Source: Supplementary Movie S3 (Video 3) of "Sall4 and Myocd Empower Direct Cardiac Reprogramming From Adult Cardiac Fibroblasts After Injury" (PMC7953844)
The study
The authors isolate cardiac fibroblasts from infarcted tissue of adult mice (MICFs), deliver combinations of transcription factors with doxycycline-inducible lentiviruses, and test whether the cells are reprogrammed toward a cardiomyocyte fate.

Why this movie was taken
It belongs to the functional examination of cultures given five factors, Gata4, Mef2c, Tbx5, Myocd and Sall4 (GMTMS), about 4 weeks after induction. It is one greyscale transmitted-light field, apparently phase contrast, with no fluorescent marker; brightness reflects cell optics, not a reporter. The mouse line used for this recording is not stated. Scale bar 100 µm. No clock is printed and the frame interval is not stated; of 557 frames about 190 are distinct, so many are repeats.

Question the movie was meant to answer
Do cells in the culture show any contractile activity at this stage, and if so, where in the field and with what pattern?

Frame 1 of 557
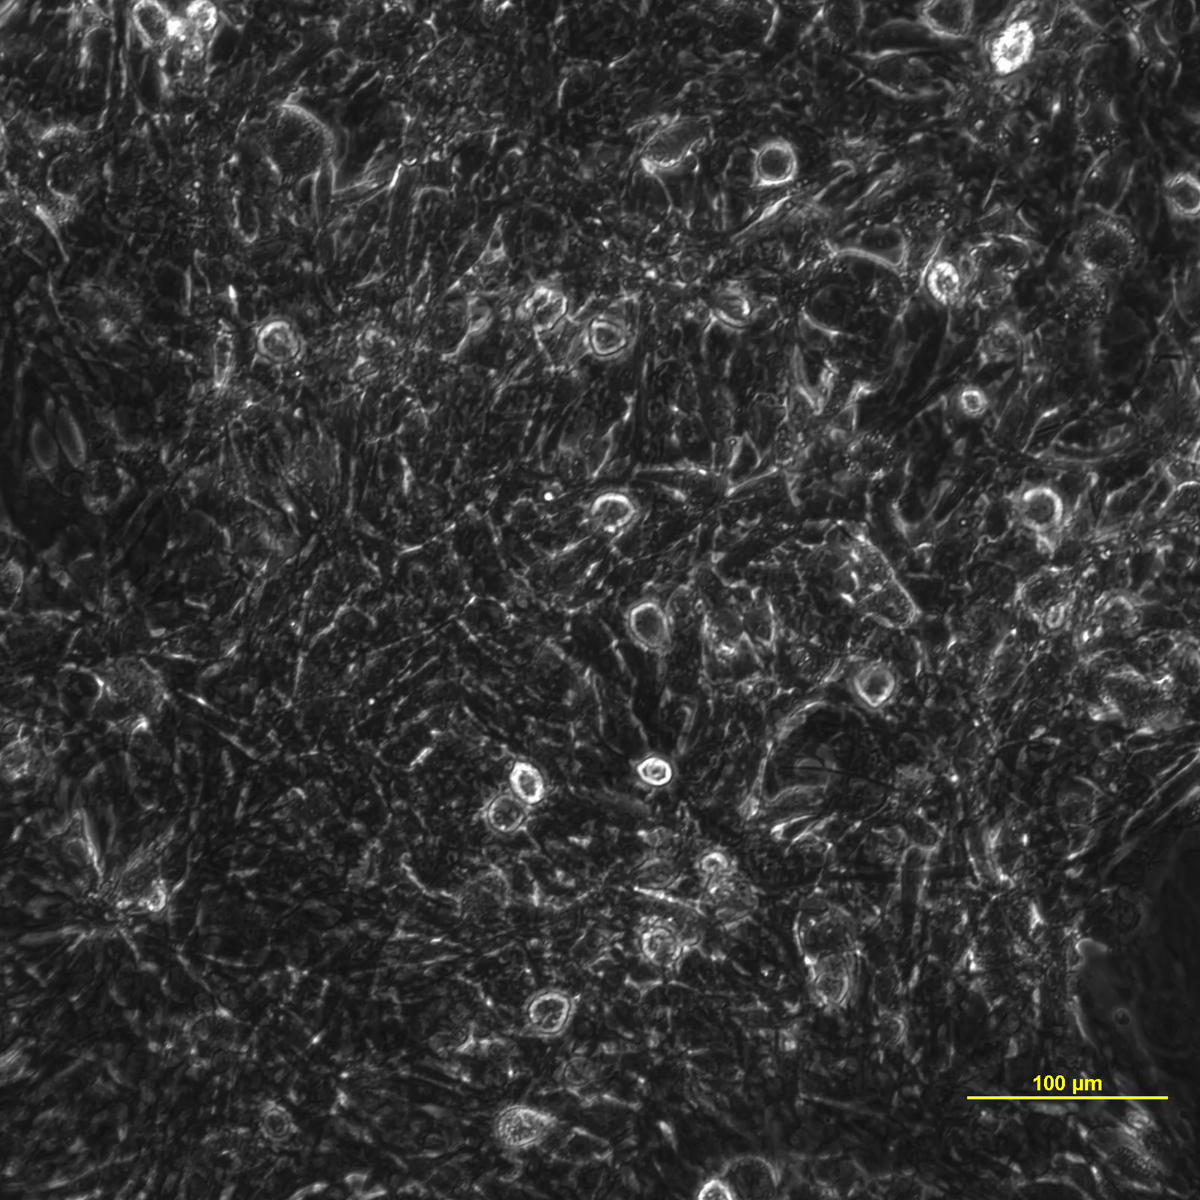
These are fibroblasts from infarcted adult mouse heart, about four weeks after induction of Gata4, Mef2c, Tbx5, Myocd and Sall4. In other work, Gata4, Mef2c and Tbx5 cooperate to switch on sarcomere and calcium-handling genes, and myocardin boosts muscle genes, including smooth-muscle ones. Sall4's contribution is less settled. A cell that completes the conversion should twitch: membrane excitation admits calcium, the sarcoplasmic reticulum releases more, troponin frees actin for myosin, and calcium reuptake lets the cell relax. Unconverted fibroblasts and myofibroblasts pull too, but through stress fibres that hold slow, steady tension. Quick shortening followed by recoil is therefore what the recording tests for, and whether neighbours share a rhythm would bear on their coupling.

The culture is now a crowded, probably multilayered sheet of interwoven spindle-shaped and spread cells. Rounded, refractile cells, roughly 15–25 µm across, sit on or within it; they could be loosely attached, dividing or dying. Near the left edge of the lower half, processes or fibres converge on one focus, perhaps a site of sustained traction. The sheet is continuous enough to transmit a pull between neighbours, but I see no clear striations, and a single frame cannot show which cells, if any, contract.

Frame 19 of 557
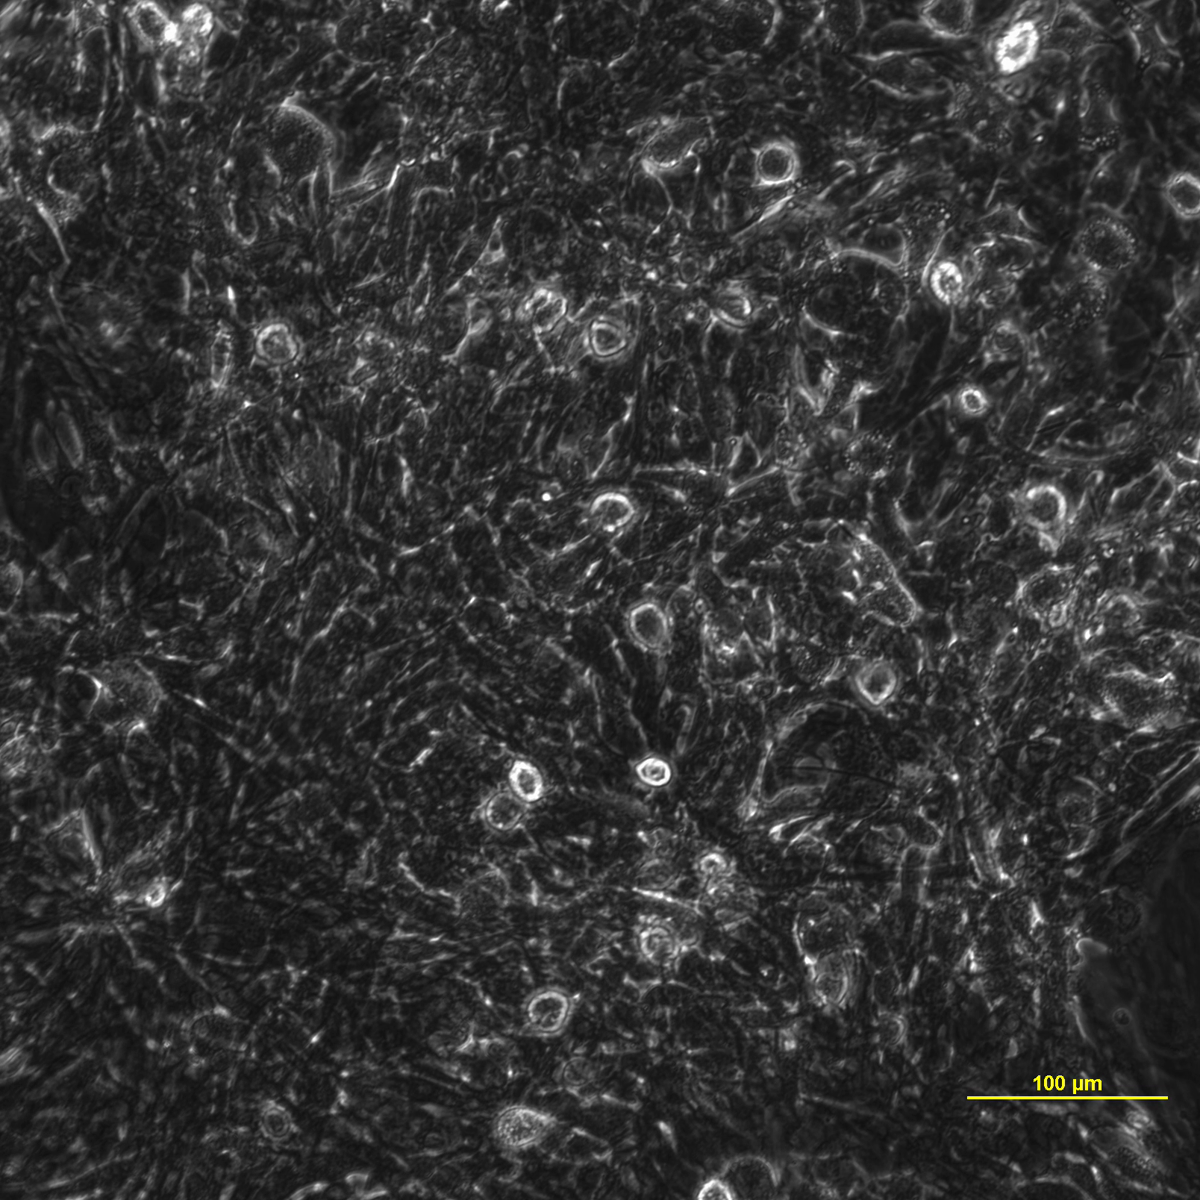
The culture makes a quick movement that starts along its left margin, the first sign compatible with a twitch. After one picture repeated for ten frames, the left side shifts in a single step. Tissue in the upper left is carried about 4-5 µm left and down, the cells below it about 2 µm left, and the left-hand fan about 2 µm left and up. These paths converge on the left edge, so tissue at or just beyond it has probably shortened. The fan softens only slightly and moves less than its neighbours above, so it may be carried rather than pulling.

Rounded cells in the centre and lower centre move about 1 µm or less, while one at the top of the upper-right tissue moves about 2 µm outward. That unevenness argues against simple stage drift. Passive cells can be tugged by a contracting neighbour, so motion alone does not identify the converted cells.

The earlier idea of purely sustained traction at the fan now looks less likely. No recoil follows yet, and rhythm remains unproven.

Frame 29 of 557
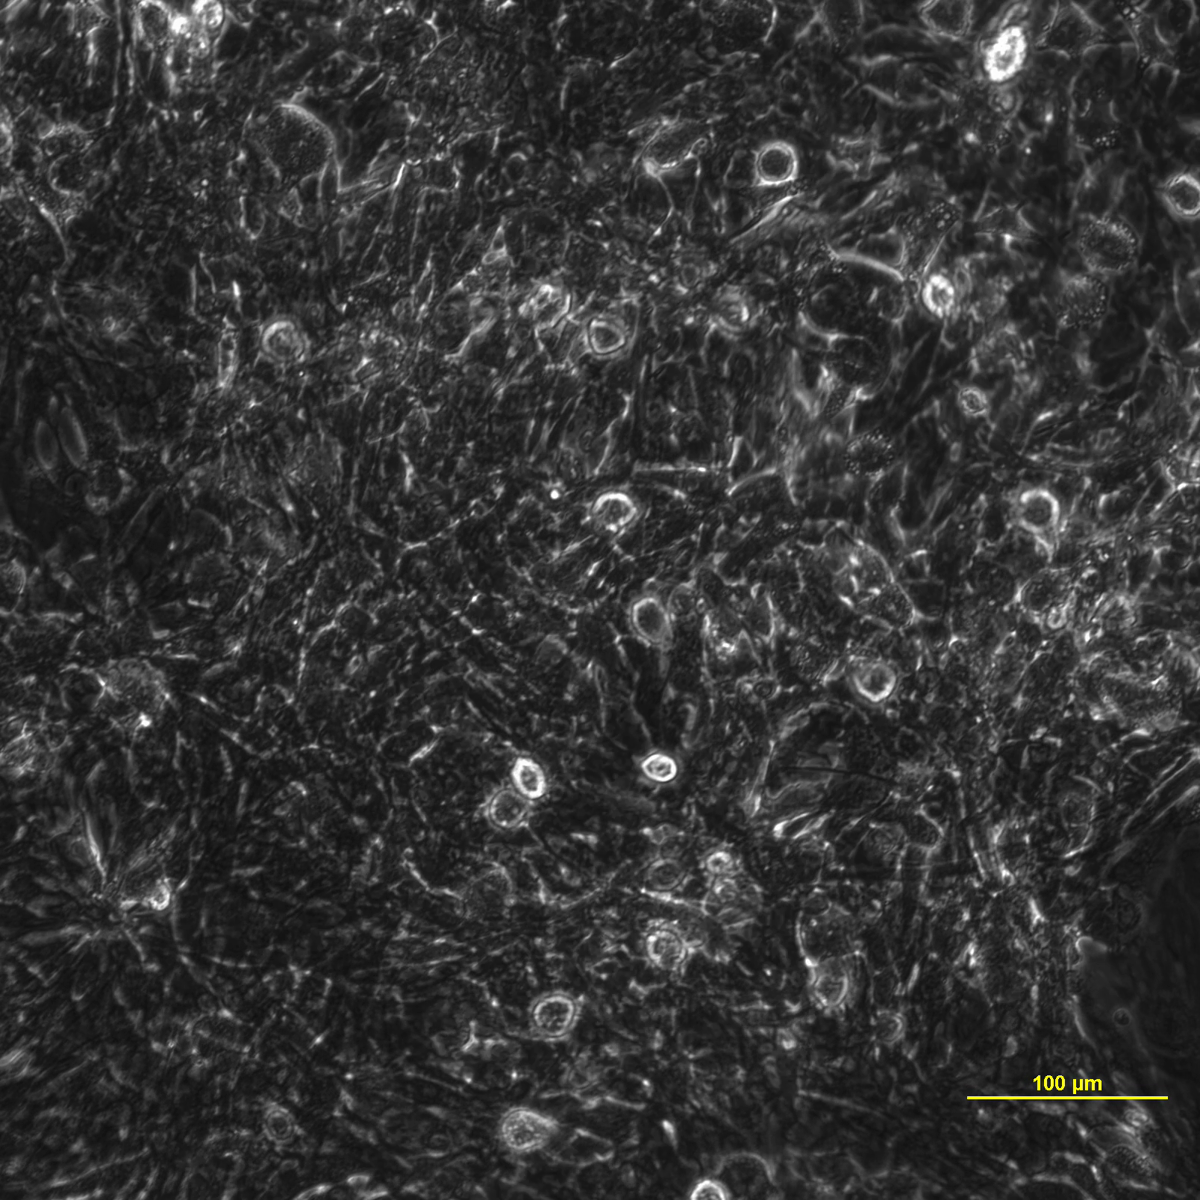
The shortening passes from the left margin into the lower-centre tissue and then to the upper right, and the lower-centre tissue completes an out-and-back movement, good support for an active twitch. In one step, rounded lower-centre cells are carried about 6-7 µm left while the fibres beneath them lose sharpness. The upper-left tissue and the left-hand fan swing 4-7 µm the opposite way. The two sides close on the tissue between the fan and the lower-centre cells, which places the shortening there and makes the fan a load being pulled. One picture later the lower-centre cells swing back 7-9 µm, slightly past their starting positions. Elastic recoil of the stretched sheet would explain this; slow stress-fibre tension would not.

The upper-right cells stay within about 2 µm during the leftward pull. During the return they move about 5-9 µm toward the centre, while the lower-centre cells move up and right. These converging motions argue against drift and suggest a second pull between the two groups.

The regions therefore contract one after another, but one cycle cannot establish rhythm, and the rounded cells may be passengers.

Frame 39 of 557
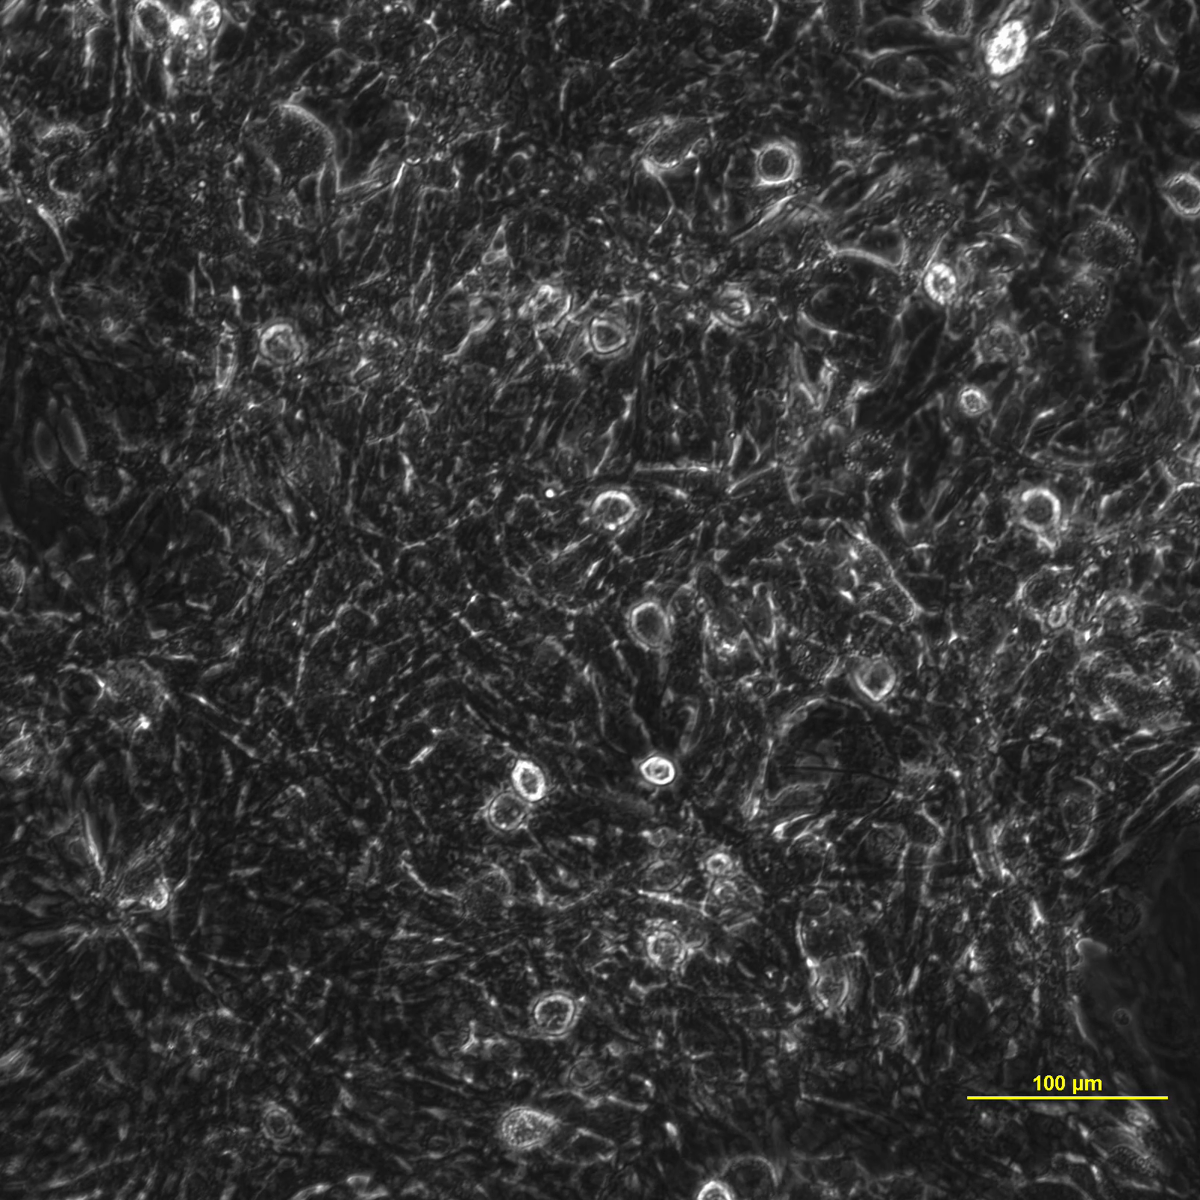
The upper-right sheet now relaxes, completing its own out-and-back cycle and supporting the idea that a second contractile source lies there. New pictures appear about every nine frames, and the tissue lets go between one picture and the next. A rounded cell there moves about 5-6 µm away from the centre, and another near the top margin about 4 µm the same way. Nearby membranes and granules sharpen, and a rounded cell beside them becomes distinct, so the sheet probably also changed height as tension fell.

The lower-centre cells slip only 1-2 µm back, down and left. Their earlier overshoot was therefore probably partly a tug from the upper-right contraction, rather than recoil alone. The left-hand fan barely changes, so this release is local. Mechanical linkage is now plausible between regions, but it does not show electrical coupling, and regular beating remains untested.

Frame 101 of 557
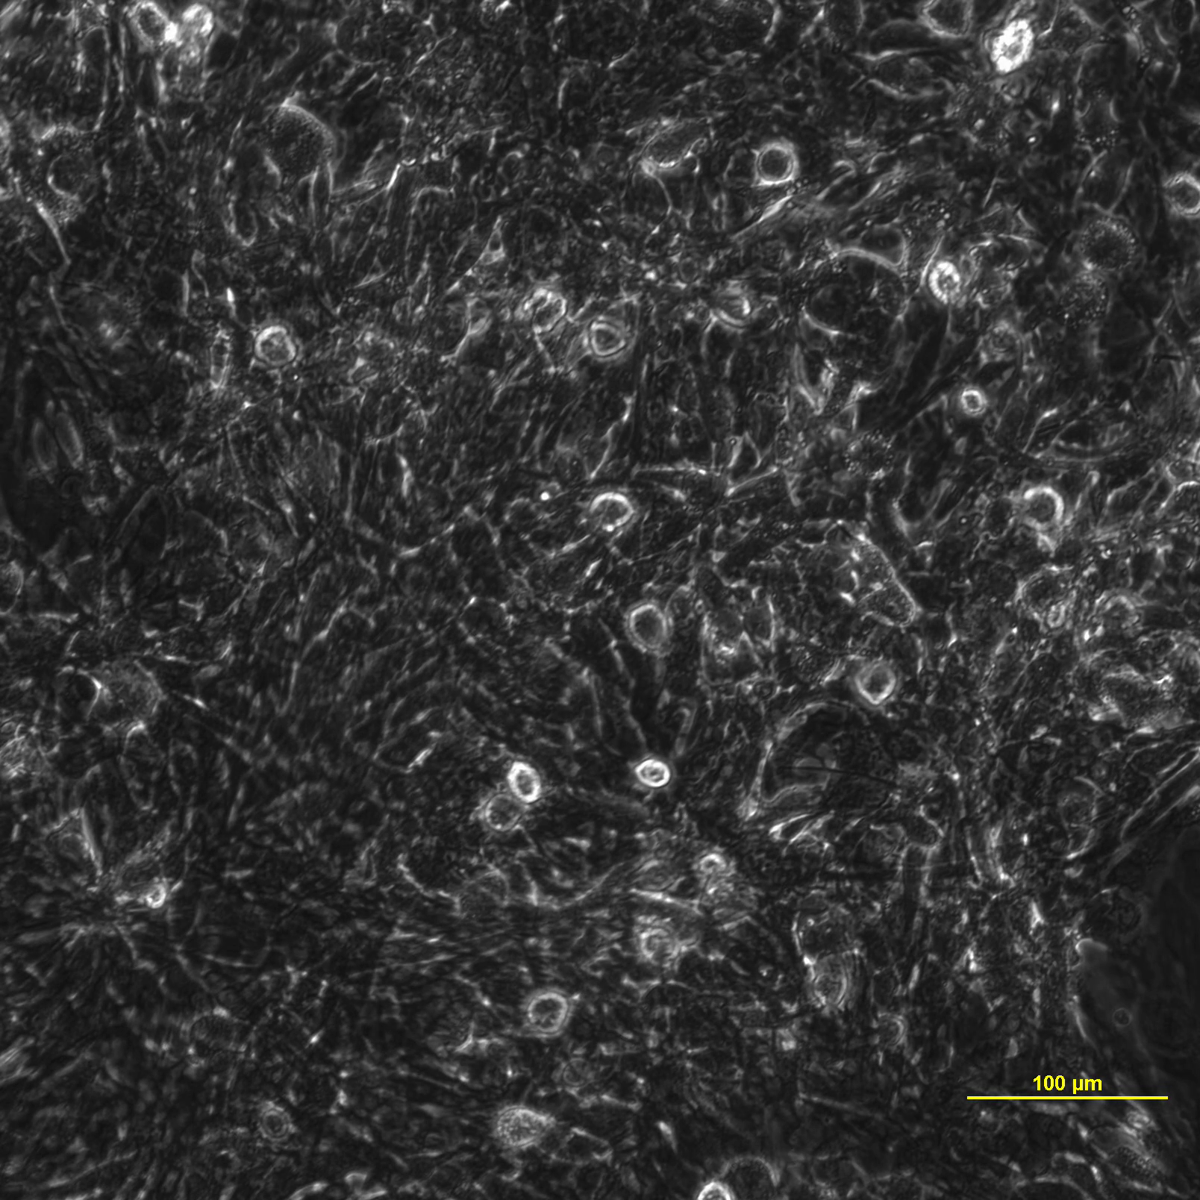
The culture settles after its first cycle and then starts another, again from the left margin, the first sign that contraction repeats here. The sheet first loses residual tension slowly: the upper-right cells creep about 3 µm outward and the lower-centre cells 1-2 µm left, consistent with viscoelastic relaxation of the matrix and passive cells. Late in this quiet phase, a small patch to the right of and slightly below the centre shifts about 1-1.5 µm downward while the rest stays still, so it may hold a weak source of its own.

The left side then changes abruptly. Upper-left tissue moves about 3-4 µm left and down, the cells below it about 2 µm left, and the fan 1-2 µm the same way, while fibres above and around the lower-centre cells soften and those cells have slid only about 1 µm. This repeats the first onset, with the shortening probably at or beyond the left edge.

The upper-right cells do not join this step. The two left-margin onsets lie about 83 frames apart, and two cannot show regularity.

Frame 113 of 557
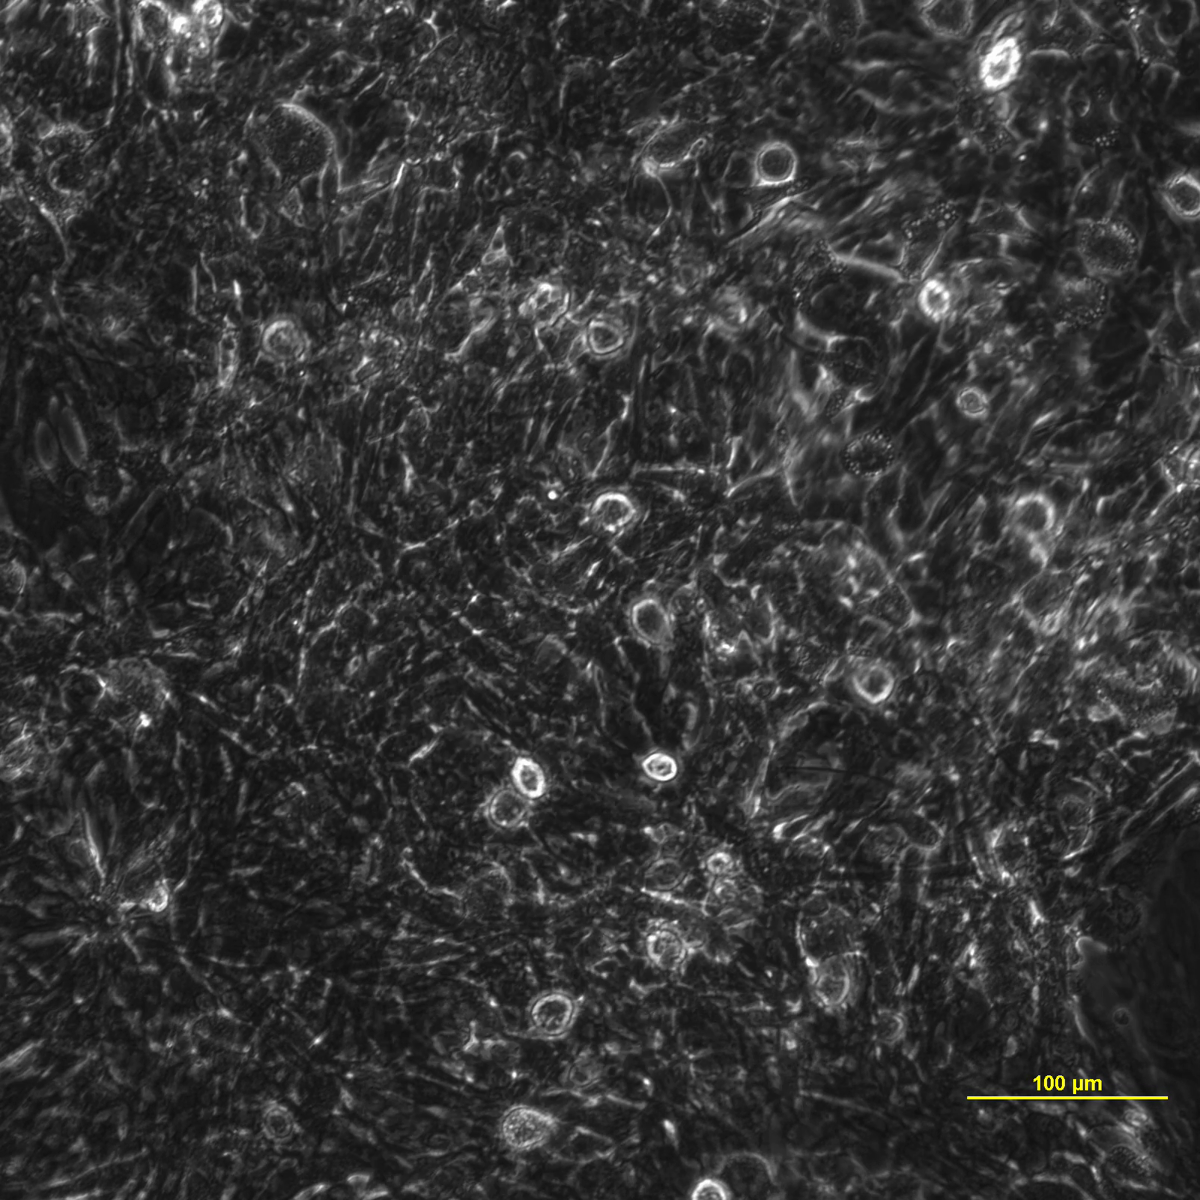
The second contraction travels the same way as the first: from the left margin into the tissue left of the lower-centre cells, then into the upper right. The lower-centre cells first travel another 4-5 µm left while the upper-left tissue and the fan swing 3-7 µm back to the right, so both sides close on the tissue between them. In the same step the upper-right cells begin moving inward by about 4-5 µm. One picture later, the lower-centre cells spring back about 7-8 µm to the right, past where this interval began, and the upper-right cells go on another 5-7 µm toward the centre.

The first inward step could be a passive tug from the left, but continued movement after the left relaxes favours a contractile source in the upper right. A repeated sequence makes unrelated twitchers less likely. In other work, fibroblasts placed between heart muscle cells passed excitation on but slowed it about tenfold (PMC3123623). Slow conduction or stretch-triggered activation could link the regions here, though two cycles cannot exclude independent pacemakers with similar periods.

